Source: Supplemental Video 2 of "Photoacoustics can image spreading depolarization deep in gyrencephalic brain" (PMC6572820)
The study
The authors combine multispectral PA and ultrasound imaging to estimate blood oxygenation (sO2) in the exposed brain of anaesthetised pigs, and test whether this can be used to monitor spreading depolarization, a self-propagating wave of neuronal depolarization, below the brain surface.

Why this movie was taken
It is from the second of two experiments, in a brain already stimulated repeatedly with potassium chloride (KCl) before recording; earlier activity was allowed to subside. A sagittal plane of the left hemisphere, about 1 cm from the midline, is imaged for 51 min, with one new KCl stimulation after a 15 min baseline. Top: estimated sO2, colour scale 0 (dark blue) to 100% (yellow), depth in mm; white pixels are masked for too little haemoglobin signal. Red and grey squares: two regions 1 mm deep and 7.5 mm apart. Bottom: sO2 in these regions, drawn in matching colours as time advances; blue line, KCl. Playback is 100 times real speed. Absolute values cannot be compared between locations, only local changes.

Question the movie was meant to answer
Does estimated sO2 change after KCl stimulation, and if so when, where, and how does any change develop across the plane and in depth?

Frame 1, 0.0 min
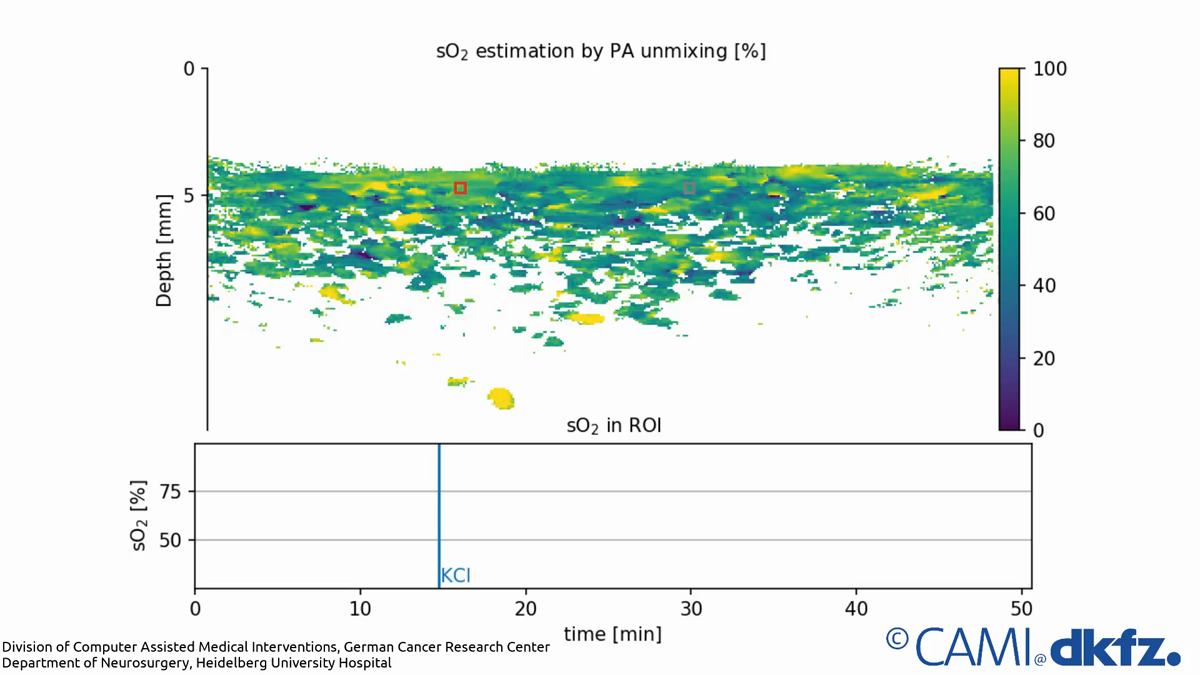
The system is the pig's living cerebral cortex and the blood that supplies it. Pial vessels run over the surface and send arterioles down to capillary beds around neurons and astrocytes, and venules drain the blood away. Haemoglobin supplies the contrast, so local sO2 reports the balance between oxygen delivered by flow and oxygen consumed, much of it by the Na⁺/K⁺-ATPase that maintains neuronal ion gradients. It does not report neuronal voltage directly.

KCl will raise extracellular potassium and may trigger a spreading depolarization. In other work, these waves cross grey matter at a few millimetres per minute, and repumping ions sharply raises oxygen demand. Vessels may dilate and raise sO2, or constrict or respond too weakly and let it fall. Earlier KCl exposure may have altered that reactivity in this brain.

For now the cortex is at pre-stimulus baseline, with no trace yet drawn. Perfused tissue begins near 4 mm on the depth scale, and most estimates are intermediate, with scattered high and low patches that probably partly reflect different vessels. The differing values at the two monitored sites cannot be ranked. Deeper coverage becomes fragmentary because too little haemoglobin signal returns, so the gaps do not mean bloodless tissue.

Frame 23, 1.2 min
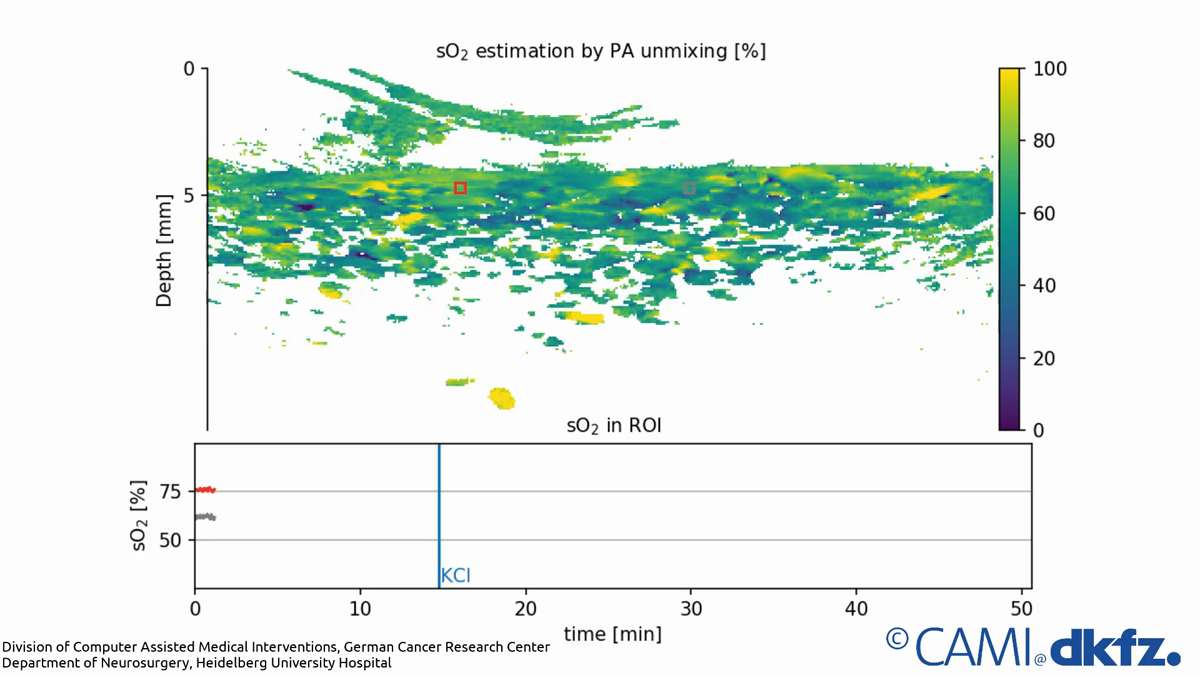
The cortex is holding a steady balance between oxygen delivery and consumption. Over this first minute, estimated sO2 stays near 76% at one monitored site and 62% at the other, varying by only a percent or two. The patchwork of higher and lower values also keeps its place in the tissue, which suggests stable perfusion without a local surge in metabolic demand. No depolarization wave is evident from its oxygenation effects, although sO2 alone cannot exclude electrical activity. This small variation sets the scale against which any KCl response must be judged.

The streaks that appear after about 0.8 min lie above the brain surface, so they are not newly perfused cortex. They probably come from an instrument or other absorber, possibly blood, in the space above the brain; unmixing can assign an sO2 value even to material without haemoglobin. The cortex beneath does not visibly change as they appear.

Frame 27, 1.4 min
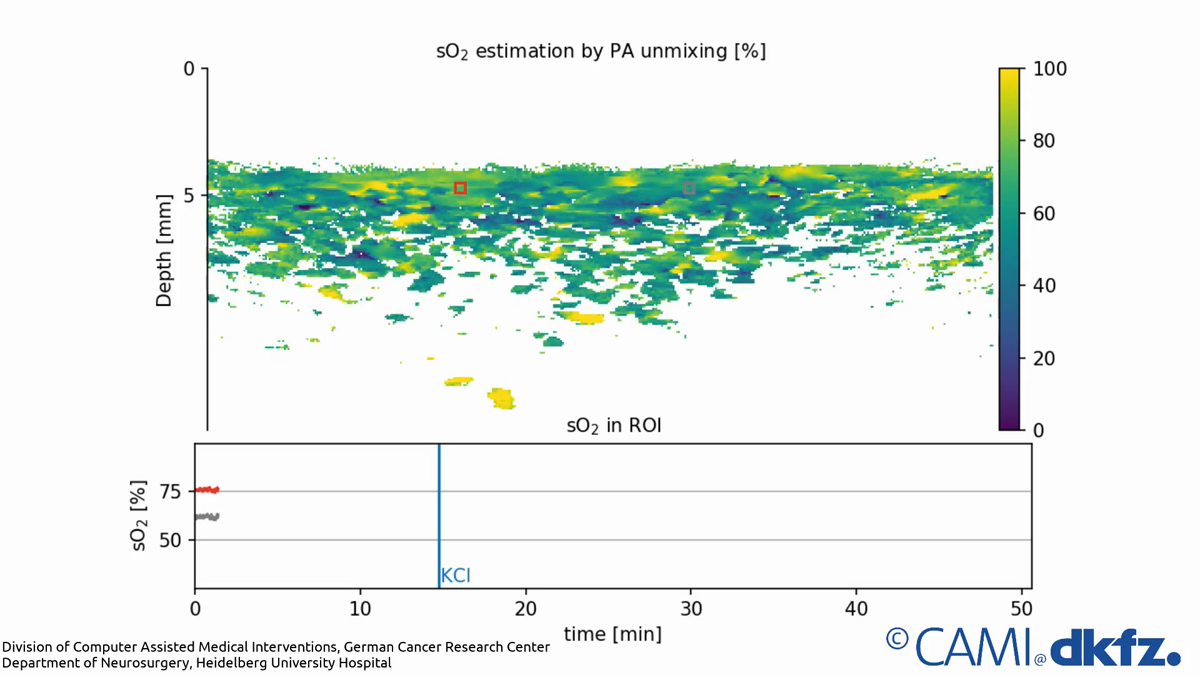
The cortex remains at its resting balance between oxygen supply and use: both monitored sites stay at their baseline values, about 76% and 62%, and the patchwork of higher and lower sO2 keeps its place. Nothing here suggests a shift in blood flow or metabolic demand.

The absorber above the brain disappears within about 0.2 min without any matching change in the tissue below. This supports the earlier reading that it lay outside the cortical circulation, since perfused vessels would not be expected to vanish this way. A briefly introduced instrument or material seems more likely than a persistent pool of blood, though blood that was rinsed away cannot be excluded. Its passage also serves as a small control, because it left no visible offset in sO2 at either site. The deepest fragments change slightly at their edges, which is signal flickering around the haemoglobin threshold rather than vessels opening or closing.

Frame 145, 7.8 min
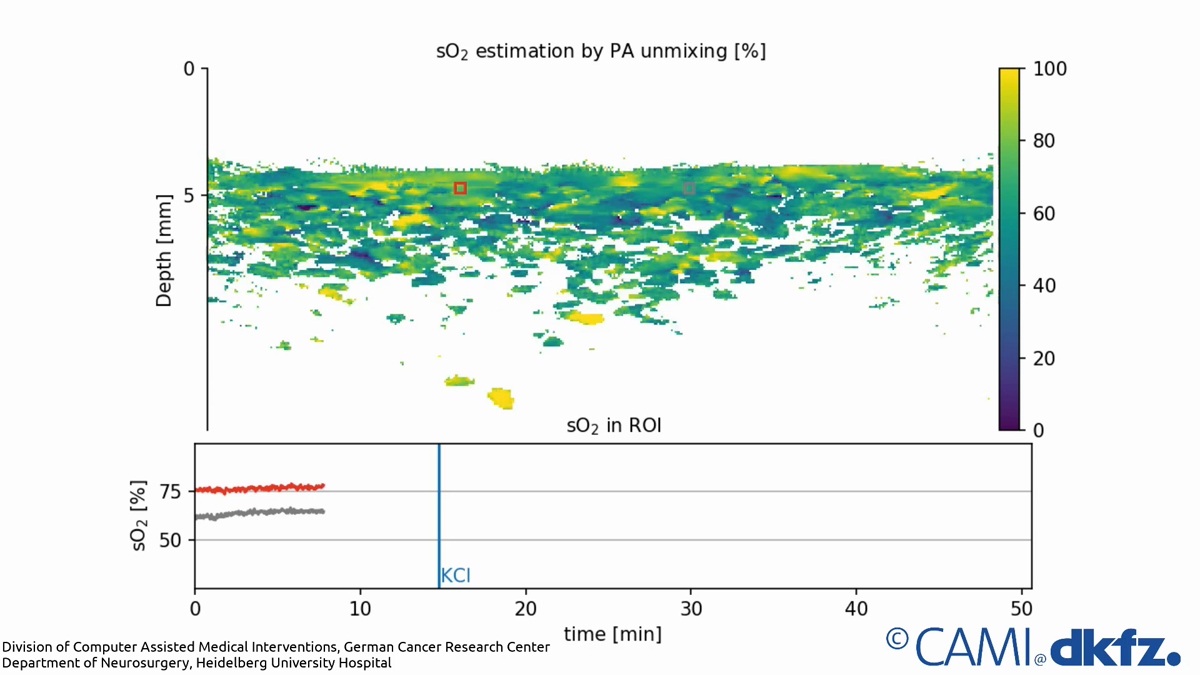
The cortex is drifting slowly toward slightly higher oxygenation, with delivery perhaps edging ahead of consumption. Estimated sO2 creeps from about 62% to 65% at one site, mostly before 5 min and then nearly level, and from about 76% to 77–78% at the other. The broad patchwork of sO2 stays in place at all readable depths.

This does not look like a spreading depolarization. No front crosses the plane, and neither site shows a sharp dip or surge. A shared influence is more likely, such as a small change in arterial pressure, CO2 or anaesthetic depth, or continued recovery from the earlier KCl exposures. Drift in illumination or coupling could mimic it.

The rise at the lower-reading site begins soon after the absorber above the brain disappeared, so my earlier note's "control" covers only immediate effects. Any KCl response must now be judged against a baseline that wanders by 2–3 percentage points over minutes.

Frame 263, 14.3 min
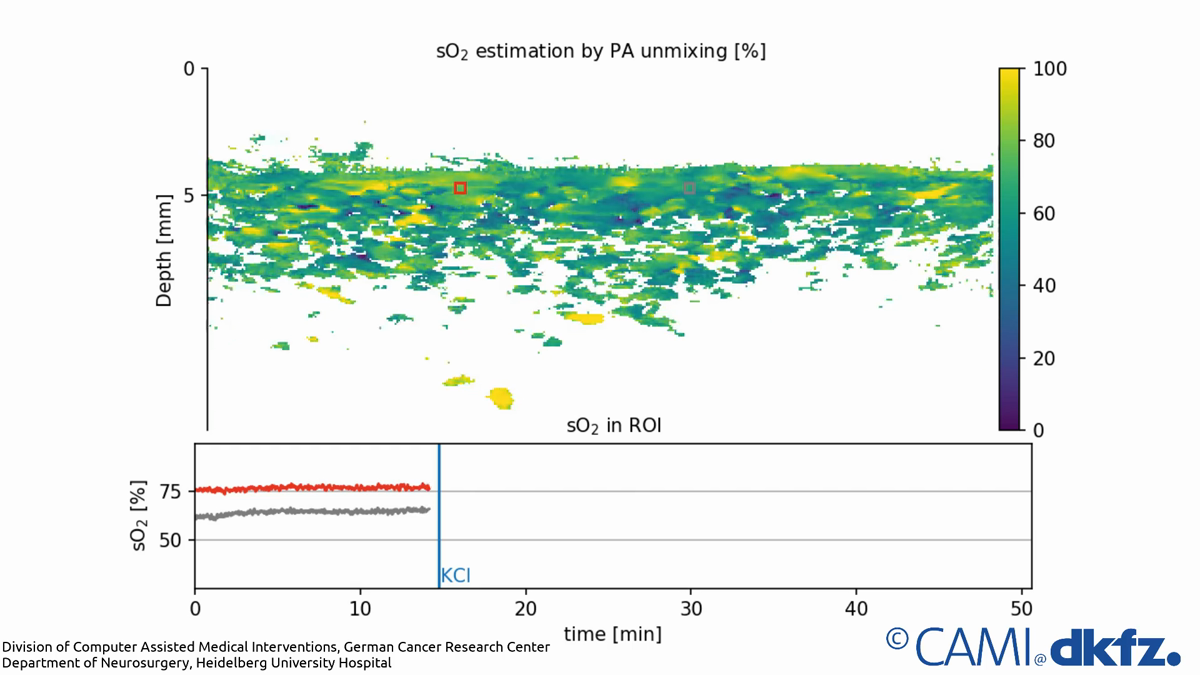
The cortex has settled: oxygen delivery and consumption now balance at a slightly higher level than at the start. Both monitored sites stay nearly flat for over six minutes, at about 77% and 65%, and the sO2 patchwork keeps its place at all readable depths. The early drift therefore levelled off, which fits a small systemic or post-KCl adjustment that has run its course, although stabilised coupling would look the same. No wave has crossed the plane, so the response can be judged against a baseline varying by only 1–2 percentage points.

By 14.3 min, about half a minute before the marked KCl, absorbing material reappears above the brain surface, mostly beyond the higher-reading site, on the side away from the other. It is probably handling or fluid in preparation for stimulation, not new perfusion, and the cortex below has not visibly responded. If KCl is delivered there, a spreading depolarization should reach the nearer, higher-reading site first.

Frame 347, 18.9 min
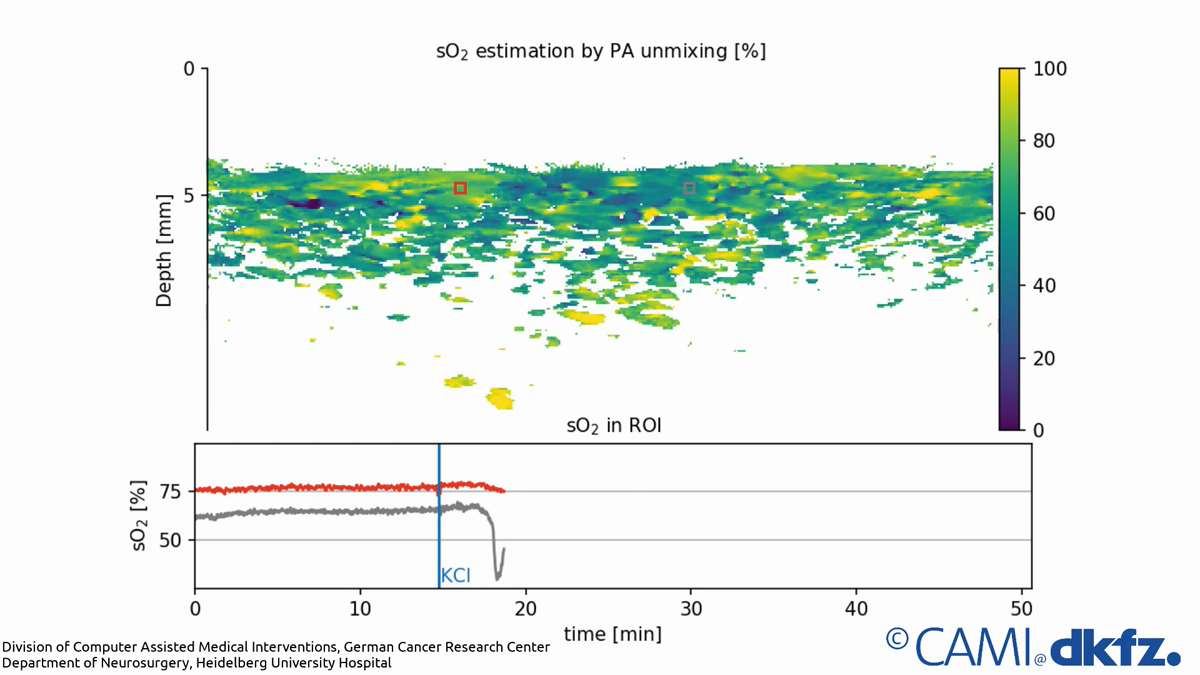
The cortex is now consuming oxygen faster than blood supplies it, probably as a spreading depolarization passes. After KCl, sO2 rises 1–2 points at both sites. The deficit first appears near 16.5 min, less than 2 min after KCl, in cortex about 1.5 mm beyond the lower-reading site, on the side away from the other. From there it runs outward, away from both sites, at about 6 mm/min. About a minute later the lower-reading site plunges from about 67% to 30%, then rebounds to about 45%, while low sO2 occupies the shallow cortex toward the other site, which has slipped only to about 75%.

The wave thus appears to emerge near the lower-reading site and leave in both directions, although it could enter from outside this plane. This contradicts my earlier prediction: the absorber did not mark its origin.

Neurons and astrocytes are probably repumping ions while supply falls short. A parallel total-haemoglobin recording shows blood content 3.5 mm beneath this site dropping by about a fifth, so constriction may contribute. Deeper patches behind the front now read higher, though deoxygenated blood above them could bias that estimate.

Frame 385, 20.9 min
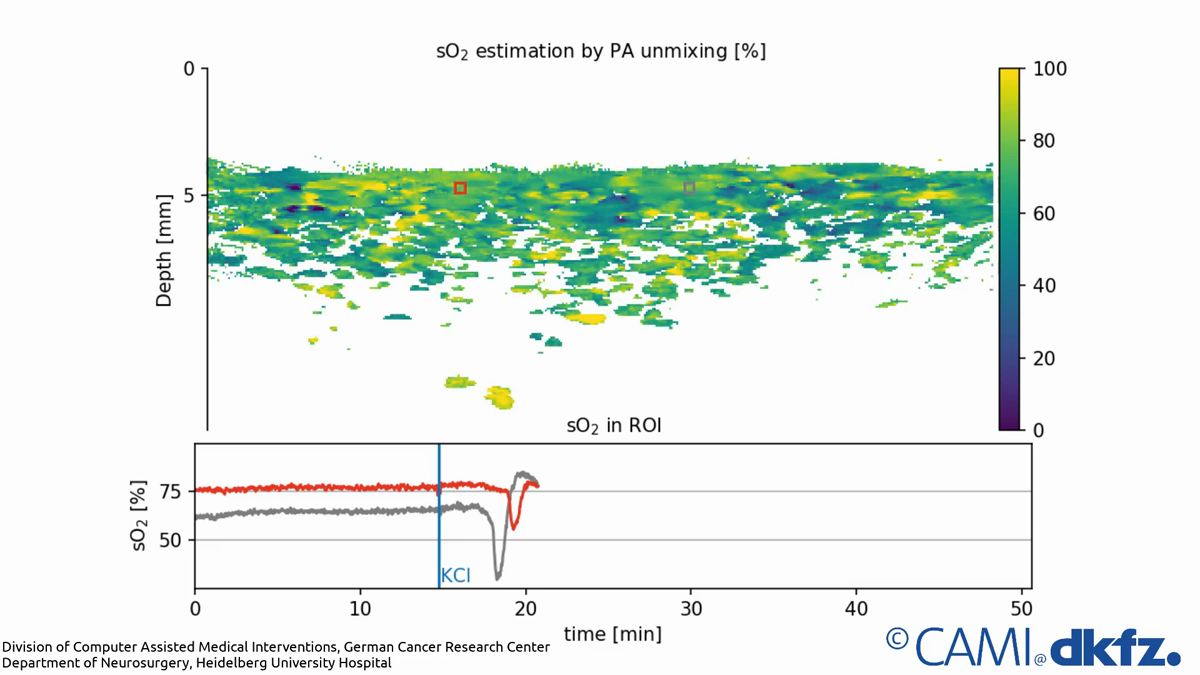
The oxygen deficit has crossed the shallow cortex from the lower-reading site to the higher-reading one, as expected of a spreading depolarization. A strongly deoxygenated patch collects just ahead of the higher-reading site, whose sO2 then drops from about 75% to 56%. Low sO2 next appears beyond it and fades. The troughs are about 1 min apart over 7.5 mm, giving an apparent 7.5 mm/min, and the front keeps about 7 mm/min beyond the second site, so it runs steadily; an oblique crossing of the plane would exaggerate this speed.

Behind the front, oxygen supply outruns demand. The first site overshoots to about 84%, some 20 points above baseline, then declines toward 79%; the second recovers to about 79%, barely above its own. In a parallel total-haemoglobin recording, blood content rises about 5% in the shallow cortex around the first site but falls about 6% around the second, so dilation can explain the first rebound better than the second, where faster flow or reduced consumption is needed.

Beyond the first site, away from the second, a new deficit moves outward from about 20 min, so another front has probably set off there. Low values also occur deeper, but overlying deoxygenated blood could contribute.

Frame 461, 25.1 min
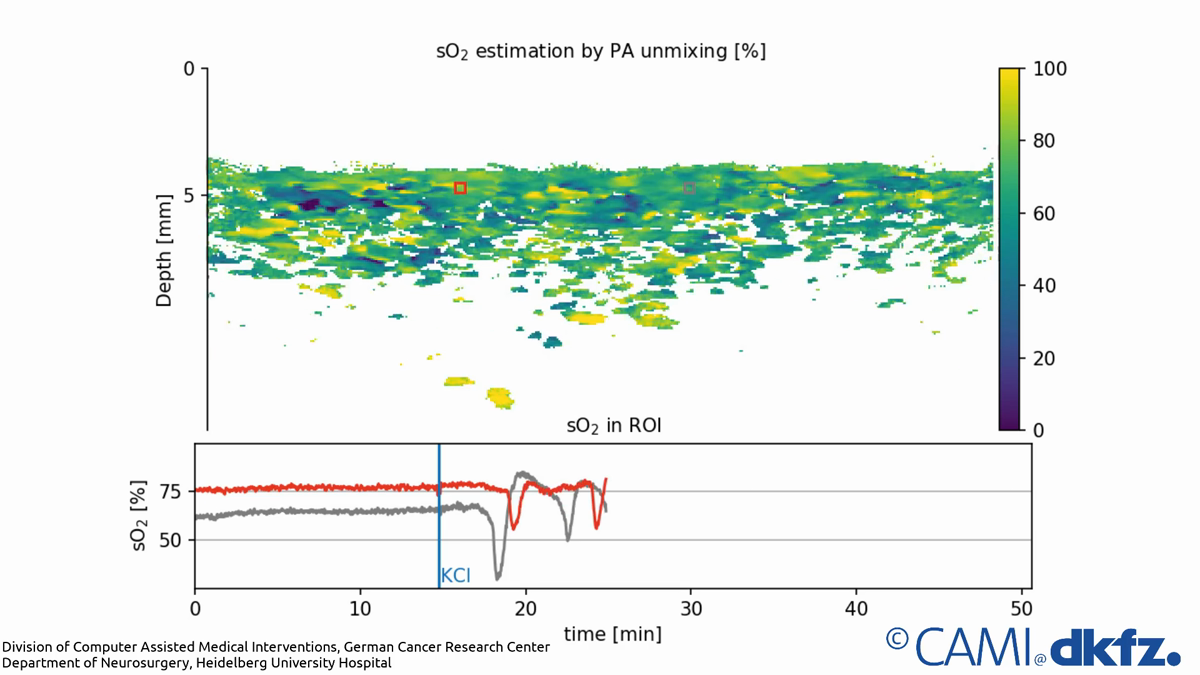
A second spreading depolarization probably crosses the cortex from the lower- to the higher-reading site. The first falls to about 50% near 22.6 min and the second to about 56% near 24.3 min; a strongly deoxygenated patch gathers ahead of the latter, then low sO2 appears beyond it by 25.1 min.

On the far side of the lower-reading site, the new deficit finishes running outward near 21 min, before that site falls, and a third outward front follows at about 23.3–24.2 min. Outward and inward passages therefore alternate. Lingering potassium may ignite a wave that reaches the two sides at different times, or a wave may circle the source, as described in other folded brains [PMC7393358]. No second KCl mark appears.

The delay between sites is now about 1.7 min, an apparent 4–4.5 mm/min against 7.5 before. The front is slowest close to the lower-reading site, near 3 mm/min, and recovers to almost 6 mm/min beyond the other, so partial refractoriness or a longer path near the source could explain it.

The first site's trough is milder than its earlier 30%, perhaps cushioned by residual high sO2. Both rebound to about 80%, and the first is already declining again, to about 65%.

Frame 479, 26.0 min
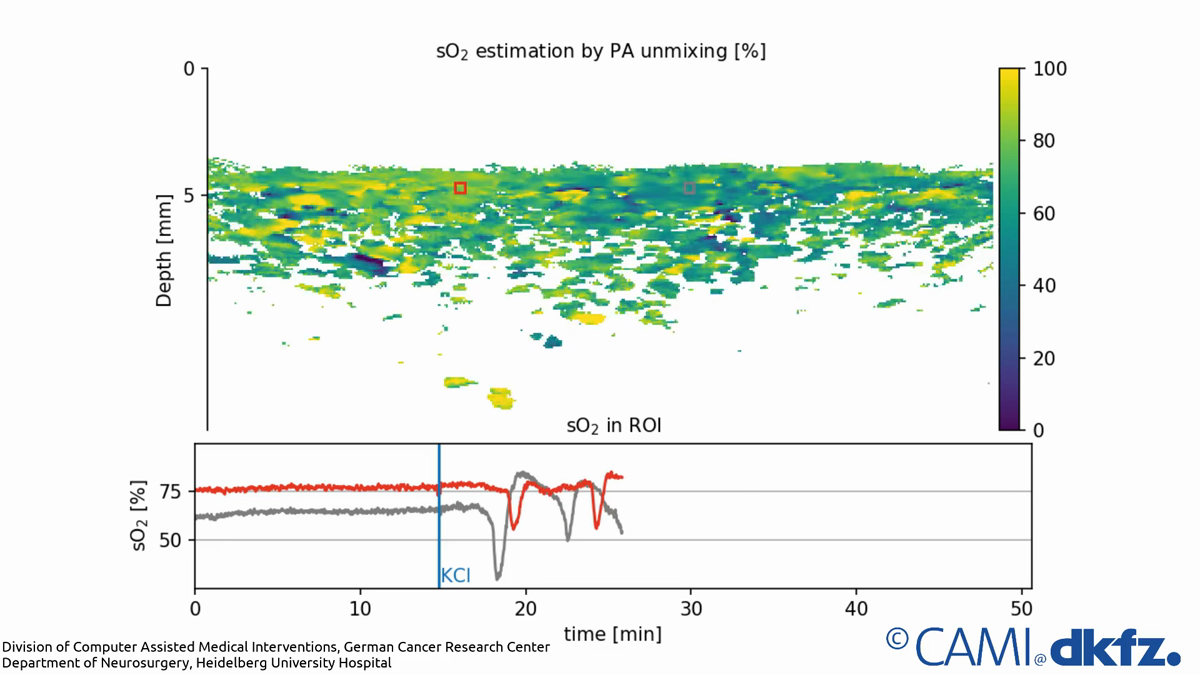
The cortex is probably meeting a third spreading depolarization at the lower-reading site while the second clears on the far side. That site's sO2 falls from about 65% to 53%, well below its 65-67% level before the wave, so a mere return to baseline no longer explains the decline. Low sO2 spreads around and below it, with the lowest patches deeper and on the side away from the other site, where an outward front has just passed. The fall is slower than the first and has not yet turned.

The higher-reading site rises to about 83% and holds there, above its baseline of 77%. A parallel total-haemoglobin recording shows blood content there dropping a few per cent further as sO2 rises, so arteriolar dilation is not supported; faster flow or lower consumption could raise sO2 instead. The strongly deoxygenated shallow patch beyond it refills within about half a minute.

As it clears, a patch about 3.5 mm below the surface darkens. It was already poorly oxygenated before KCl and had read higher, near 57%, while the blood above it was deoxygenated, so it changes opposite to its overlying tissue. A poorly oxygenated vein whose estimate is biased by that blood explains this better than a deeper wave.

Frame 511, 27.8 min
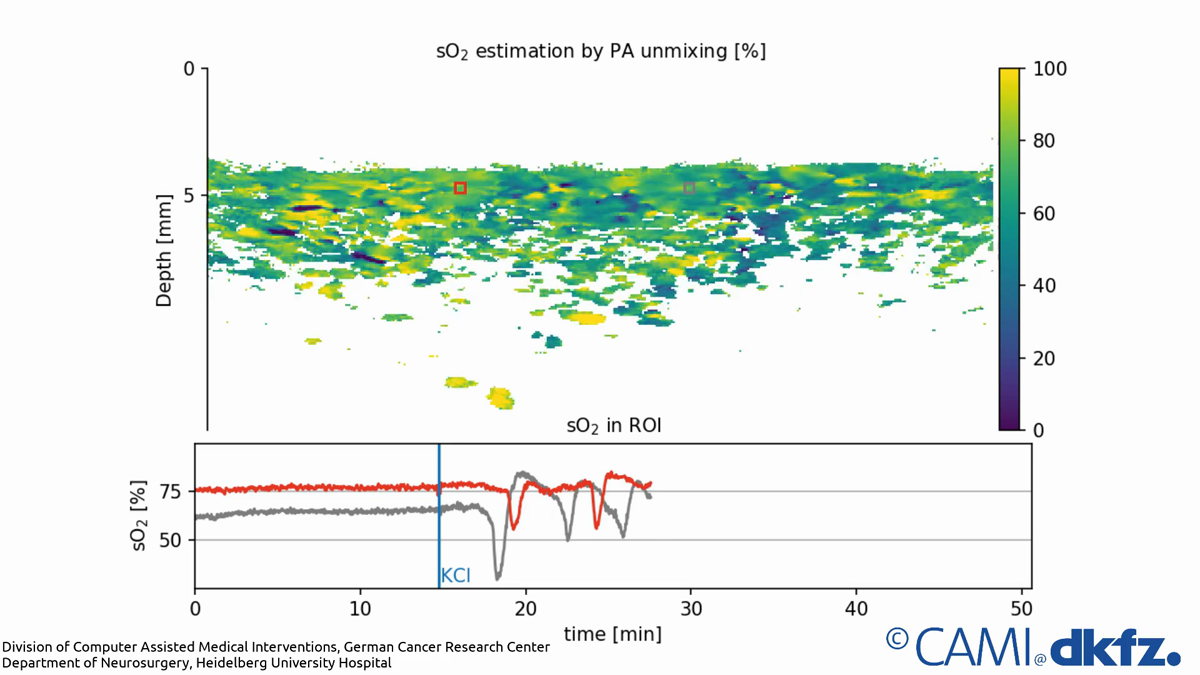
The cortex at the lower-reading site restores its oxygen balance, so its latest fall was a transient deficit, which strengthens the reading of a third spreading depolarization. Its sO2 turns near 52% at about 26.0 min and climbs to almost 80% within about a minute, again above baseline, so supply there can still outrun demand. Blood content in a parallel total-haemoglobin recording falls slightly over the same minute, which suggests faster flow or easing consumption more than a widened vascular bed. This overshoot is briefer than after the first wave: by 27.8 min sO2 is already near 72%.

The higher-reading site loses its excess oxygen, sliding from 83% to about 77–79%, with no sharp dip so far. Low sO2 now gathers in shallow cortex between the sites, close to that one, as it did before earlier dips. The third front may therefore be approaching, but it could still fade in partly refractory tissue.

On the source side of the lower-reading site, sO2 drops again from the surface to beyond 2.5 mm. As before, this deficit begins close to the site, so a fourth front is probably setting off outward, though lingering oxygen debt is not yet excluded.

